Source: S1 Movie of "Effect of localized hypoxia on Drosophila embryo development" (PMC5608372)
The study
The authors culture living Drosophila embryos on a microfluidic device that sets up a controlled oxygen gradient, film them, and test how local oxygen concentration affects developmental movements. They also model how oxygen enters the embryo.

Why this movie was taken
It belongs to a series of embryos held at different oxygen levels; this one is labelled 17%. GFP driven by en-GAL4 marks the engrailed-expressing stripes (14 in the full pattern), used as landmarks to follow germ band shortening. The GFP reporter is given as UAS-mCD8-GFP in the methods but UAS-a-tub-GFP in the results. For this series, embryos were dechorionated, collected about 5 h after laying, and placed with the long axis parallel to the gas channels, so both ends are assumed to see the same oxygen. Single greyscale panel, epifluorescence, 10x objective. The printed clock runs from 0 to 84 min over 85 frames, about 1 min per frame. There is no scale bar; the orientation is not labelled.

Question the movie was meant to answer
At 17% oxygen, do the positions of the engrailed stripes change over time, and if so, where and how fast?

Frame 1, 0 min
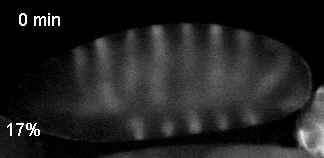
This is a Drosophila embryo with its germ band, the segmented trunk epithelium, still folded back on itself. During extension the trunk lengthens around the posterior pole, so the future tail comes to lie on the dorsal side, behind the head. During shortening, known from other work to depend on germ band cell shape changes and on the amnioserosa, a squamous tissue that folds over the tail end and pulls on the crook of the band (PMC9574642), the tail returns to the posterior pole. Actomyosin and adhesion remodelling cost ATP, so low oxygen could slow or stop this; in other embryos, severe hypoxia often arrests development at this step (PMC4670008). Oxygen must diffuse in from outside; 17% is only mildly below air, and both ends should see about the same level.

GFP driven by en-GAL4 marks the engrailed cells, which lie at the posterior of each segmental unit and so serve as fixed tissue landmarks. Seven long stripes run along one flank, which I infer is ventral; an oblique stripe and a fainter patch turn around the posterior pole, and five short stripes lie on the opposite, dorsal edge, giving roughly the full 14. The stripe-poor end is probably the head. The foremost dorsal stripe sits well forward, so the germ band is extended, probably around stage 11. One frame cannot say whether retraction has begun.

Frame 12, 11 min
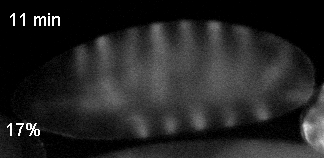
Germ band shortening seems to be starting, unevenly. The whole view drifts slightly, carrying the neighbouring embryo along, so I judge motion against the embryo's own poles. On that basis, the dorsal stripe nearest the posterior pole moves toward it by about 2% of embryo length, opening the gap to the stripe ahead, while the foremost dorsal stripes hardly advance but the leading one leans more. The faint engrailed patch at the pole also shifts from the dorsal toward the ventral side, as expected if tissue is turning back around the end. The movement is gradual, with no sudden jump.

The ventral stripes stay nearly fixed, at most edging headward. The widening gap suggests that segments near the bend are stretched or rotated before the tail end follows. Pulling from the turning tissue, cell shape change or amnioserosa tension could cause this; cell outlines are unresolved. At 17% oxygen, this movement has evidently not been blocked.

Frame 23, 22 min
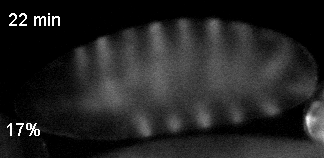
Shortening continues at 17% oxygen with the same graded pattern, still drawn mainly from the rear of the dorsal limb. Measured against the embryo's own poles, the dorsal engrailed stripe nearest the posterior pole moves another 2% or so of embryo length toward it, about 0.2% per minute, much as before. The stripes ahead follow by progressively less, and the foremost, nearest the tail tip, hardly advances. The motion is steady, without a pause or jump.

The gaps between dorsal stripes therefore widen, most clearly next to the bend, so these segments are probably being drawn out toward the pole before the tail is released. The stripe nearest the bend also tilts, its dorsal edge leading, and the patch at the pole shifts a little further ventrally, consistent with tissue turning around the end. Ventral stripes edge headward by roughly 1%. Whole-embryo drift or rolling would not readily produce this graded displacement, but the frames cannot separate active cell shape change from amnioserosa pulling.

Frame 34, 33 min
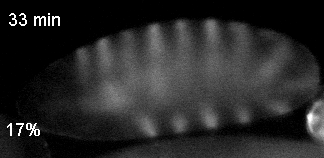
Shortening continues and now reaches the whole dorsal limb, including the part nearest the tail tip. Measured against the embryo's own poles, the dorsal engrailed stripe nearest the posterior pole moves about 2.5% of embryo length toward it, or 0.2 to 0.25% per minute, the same or slightly faster than before. The foremost dorsal stripes, almost still earlier, now follow by about 1%. This gradient keeps widening the gaps nearest the bend, and the stripe there is now strongly slanted.

On the ventral limb the foremost stripe stays nearly fixed, while those from the third back all move headward by about 1.5%. The foremost four segments are therefore crowding together along the body axis, but the rear ones shift as a block and keep their spacing. With the patch at the pole also shifting ventrally, the trunk appears to be feeding around the posterior end into a ventral side that is compacting at its front. Those front cells are probably shortening along the head-to-tail axis, or being pushed by tissue behind; cell outlines would be needed to tell. Nothing here suggests an oxygen-dependent arrest.

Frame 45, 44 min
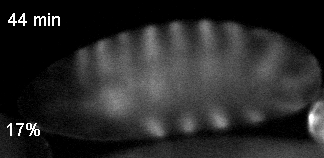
Germ band shortening speeds up, and the tail-tip part of the dorsal limb now moves with the rest. Over these 11 min, the foremost dorsal engrailed stripe travels about 2% of embryo length toward the posterior pole, the middle ones about 2.5% and those near the bend about 3%, or close to 0.3% per minute there. Much of the middle stripes' gain comes after about 37 min. The rearmost dorsal stripe is flattening into a faint arc as its segment turns around the pole.

The middle and rear ventral stripes move headward by about 2-2.5%, while the foremost is almost fixed, so ventral segments keep crowding together, now slightly at the rear as well. The oblique stripe is becoming more upright as its segment probably joins the ventral trunk. The tail's movement fits the earlier idea of stretch followed by release, without proving it; perhaps resistance falls once segments clear the bend, or contraction and amnioserosa pull strengthen. At 17% oxygen, the movement is accelerating, though only the other oxygen levels can show whether this rate is normal.

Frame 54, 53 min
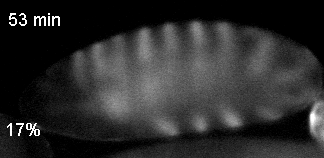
The germ band is now retracting along its whole length at 17% oxygen. The tail-tip region has nearly matched the speed of the rest of the dorsal limb: measured against the embryo's poles, its foremost engrailed stripe moves about 3-3.5% of embryo length toward the posterior pole in 9 min, and the distinct stripe nearest the bend about 5%, or roughly 0.35-0.55% per minute. The front gaps between dorsal stripes therefore widen only slightly, and the one nearest the bend still widens clearly. The limb is thus shifting toward bulk movement while still lengthening a little. The foremost stripe is drawn into a longer slant with its dorsal edge leading, so its segment is probably being sheared, and the faint arc farther back moves around the pole.

The ventral trunk moves headward by about 1.5-2% at the front and 3-4% at the rear, so even the previously near-fixed foremost stripe now shifts while the rear segments clearly crowd too. Incoming tissue may be pushing the ventral side forward, or ventral cells may be shortening. The opposite motion of the two limbs rules out simple drift.

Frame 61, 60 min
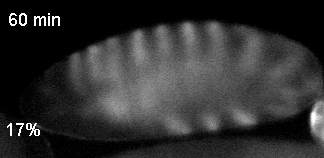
Germ band shortening is now close to bulk retraction: at 17% oxygen the tail-tip region moves nearly as fast as the tissue near the bend. Measured against the embryo's poles, the three distinct dorsal engrailed stripes each travel about 3-4% of embryo length toward the posterior pole in 7 min, roughly 0.4-0.5% per minute, the tail tip lagging slightly if at all. The whole limb has sped up again, and the movement is steady, without a jump. The stripe nearest the bend spreads into a diffuse band as its segment turns around the pole.

On the ventral side, the engrailed stripes move headward by about 1% at the front, 3% at the rear, and 4% for the oblique stripe, which becomes more upright. Behind it, another slanted stripe emerges as the next segment joins the ventral flank. This graded motion keeps compacting the trunk, probably by cell shortening together with incoming tissue. The similar speeds of the oblique and dorsal stripes suggest continuous flow around the bend. A faint patch has also become visible in the head, possibly one of the head engrailed groups.

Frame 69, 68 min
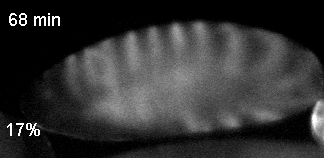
Retraction of the germ band is faster again at 17% oxygen, and the trunk is now turning around the posterior pole at its highest rate so far. Corrected for slight drift, the three distinct dorsal engrailed stripes each move roughly 5.5-7% of embryo length toward the pole in 8 min, about 0.7-0.85% per minute, steadily and without a pause. The tail-tip region moves almost in bulk with the rest, lagging a little so that the dorsal limb still lengthens slightly, while the stripe nearest the bend pulls slightly ahead and flattens along the dorsal edge as its segment probably starts the turn.

The ventral trunk moves headward in a gradient, from about 1.5% at the front to 7% for the formerly oblique stripe, now upright. The next slanted stripe is straightening behind it, and a fainter one is coming around the pole. The matching speeds on either side of the bend support continuous flow. Ventral gaps keep narrowing, so these cells are probably shortening head to tail, being pushed, or both; the movement shows no stall at 17% oxygen.

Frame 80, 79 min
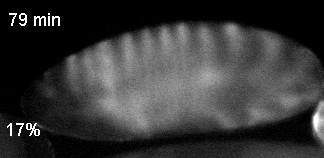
The germ band is retracting at its fastest so far, and the tail-tip region is now catching up with the tissue ahead of it. Against the embryo's poles, the dorsal engrailed stripe nearest the tail tip moves about 10-11% of embryo length toward the posterior pole in 11 min (nearly 1% per minute). The next two move about 8-9%, so the gap behind the tail-tip stripe narrows, as expected when a stretched band recoils, its segments shorten, or the next stripe is delayed as it flattens toward the turn.

Beyond the bend, the slanted ventral stripe is now upright after moving headward by about 14%, or 1.3% per minute, and the fainter one following it has joined the flank. The stripe ahead of them moves about 10% and slows toward the end, while the foremost stay almost fixed, so segments already on the ventral side continue to pack together.

The dorsal side vacated by the tail lacks stripes and is probably covered by amnioserosa. A diffuse glow brightens at mid-body and along this vacated edge; it could be yolk or gut seen through the thin covering, or hindgut. At 17% oxygen, retraction is still far from stalling.

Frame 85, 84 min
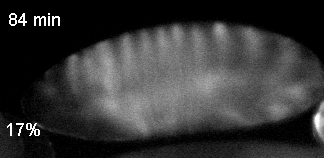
The germ band is still retracting as the movie ends, but no longer speeding up everywhere. Over 5 min, the tail-tip engrailed stripe moves about 4% of embryo length toward the pole (0.8% per minute, slightly slower than before), the next about 5.5-7% (1.1-1.4% per minute), and the stripe nearest the bend only about 3.5-4% as it turns inward from the dorsal edge. The gap ahead of the turning stripe therefore narrows as segments queue before the bend, while the tail-tip gap, which had been closing, widens again, so it gives no clear sign of sustained recoil.

Past the bend, the stripes that have just joined the ventral flank move headward by about 4-6%, the formerly oblique one by only about 2%, roughly half its previous rate, and the foremost stay fixed. The ventral trunk is thus settling while the rear still flows. Another stripe has joined the flank, giving about eleven ventral and three dorsal stripes, the expected 14.

The tail-tip stripe has gone from more than half an embryo length from the posterior pole at the start to rather more than a quarter, so shortening is unfinished. At 17% oxygen the stripes clearly move, most around the bend, from at most 0.2% per minute initially to about 1%; only the other oxygen levels can show whether this is slowed.

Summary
The germ band, the segmented trunk epithelium, starts folded over the posterior pole and retracts around it, but the tail has not reached that pole by 84 min. Engrailed cells serve as tissue landmarks. From 0 to about 33 min, dorsal segments nearest the bend move first while the tail-tip region barely advances, so the dorsal limb lengthens. From about 37 min the tail region follows, and by 53–60 min the limb retracts nearly in bulk, though it still lengthens slightly until about 68 min. From 68 to 84 min tissue flows rapidly around the bend, and about three more stripes join the seven upright ventral ones and the oblique one. Ventral segments meanwhile shift headward and crowd together; the foremost settle after about 70 min. The movement probably combines ATP-dependent cell shape change in the germ band with amnioserosa tension, as known from other work; neither is resolved here. At 17% oxygen retraction proceeds without a visible stall.

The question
Yes, the stripes move. Relative to the embryo's poles, the dorsal stripe nearest the bend moves poleward at about 0.2% of embryo length per minute up to 22 min. The tail-tip stripe hardly moves then, but covers about 0.55% per minute from 53 to 68 min and about 0.9% from 68 to 84 min, the dorsal stripes together averaging 0.7–0.9% over that last period. Stripes rounding onto the ventral side move headward fastest, peaking at about 1–1.3% between 68 and 79 min; the foremost ventral stripe shifts only about 6% overall. In the paper's 13% movie, ventral stripes peak at only about 0.65% per minute, yet stop moving by about 120 min, as if retraction is slowed rather than blocked. That is one embryo at each level, starting at slightly different stages. There is no scale bar, so absolute speed and the oxygen effect need replicates.

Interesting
1. Segments near the bend move before the tail region follows (0, 22 and 53 min). Amnioserosa cells are known to pull on the crook of the band (PMC9574642), which would move the bend first; alternatively, resistance at the bend may fall. The sequence is fairly certain, the mechanism is not. Laser cuts in germ band or amnioserosa, with membrane imaging, would test it.

2. The seven foremost ventral stripes end over a third closer together than at the start (0 versus 84 min). The front four crowd from early on, the rear ones only from about 40 min, when inflow speeds up. Segments may shorten actively or be compressed by incoming tissue. Crowding is clear, although embryo curvature or rolling could alter the exact figure. Tracking cell shape and junctional myosin, or blocking the flow at the bend, would separate these.

3. The ventral trunk signal nearly doubles while a neighbouring embryo dims, so GFP is probably accumulating rather than exposure rising. A small head patch appears at about 53–60 min, and a glow at mid-body and along the vacated dorsal edge strengthens after about 60 min. They could be head engrailed cells, a known site (PMC5359570), and hindgut, or yolk autofluorescence and tissue moving into focus. Confidence is low; confocal sections with Engrailed antibody and a GFP-negative control would decide.

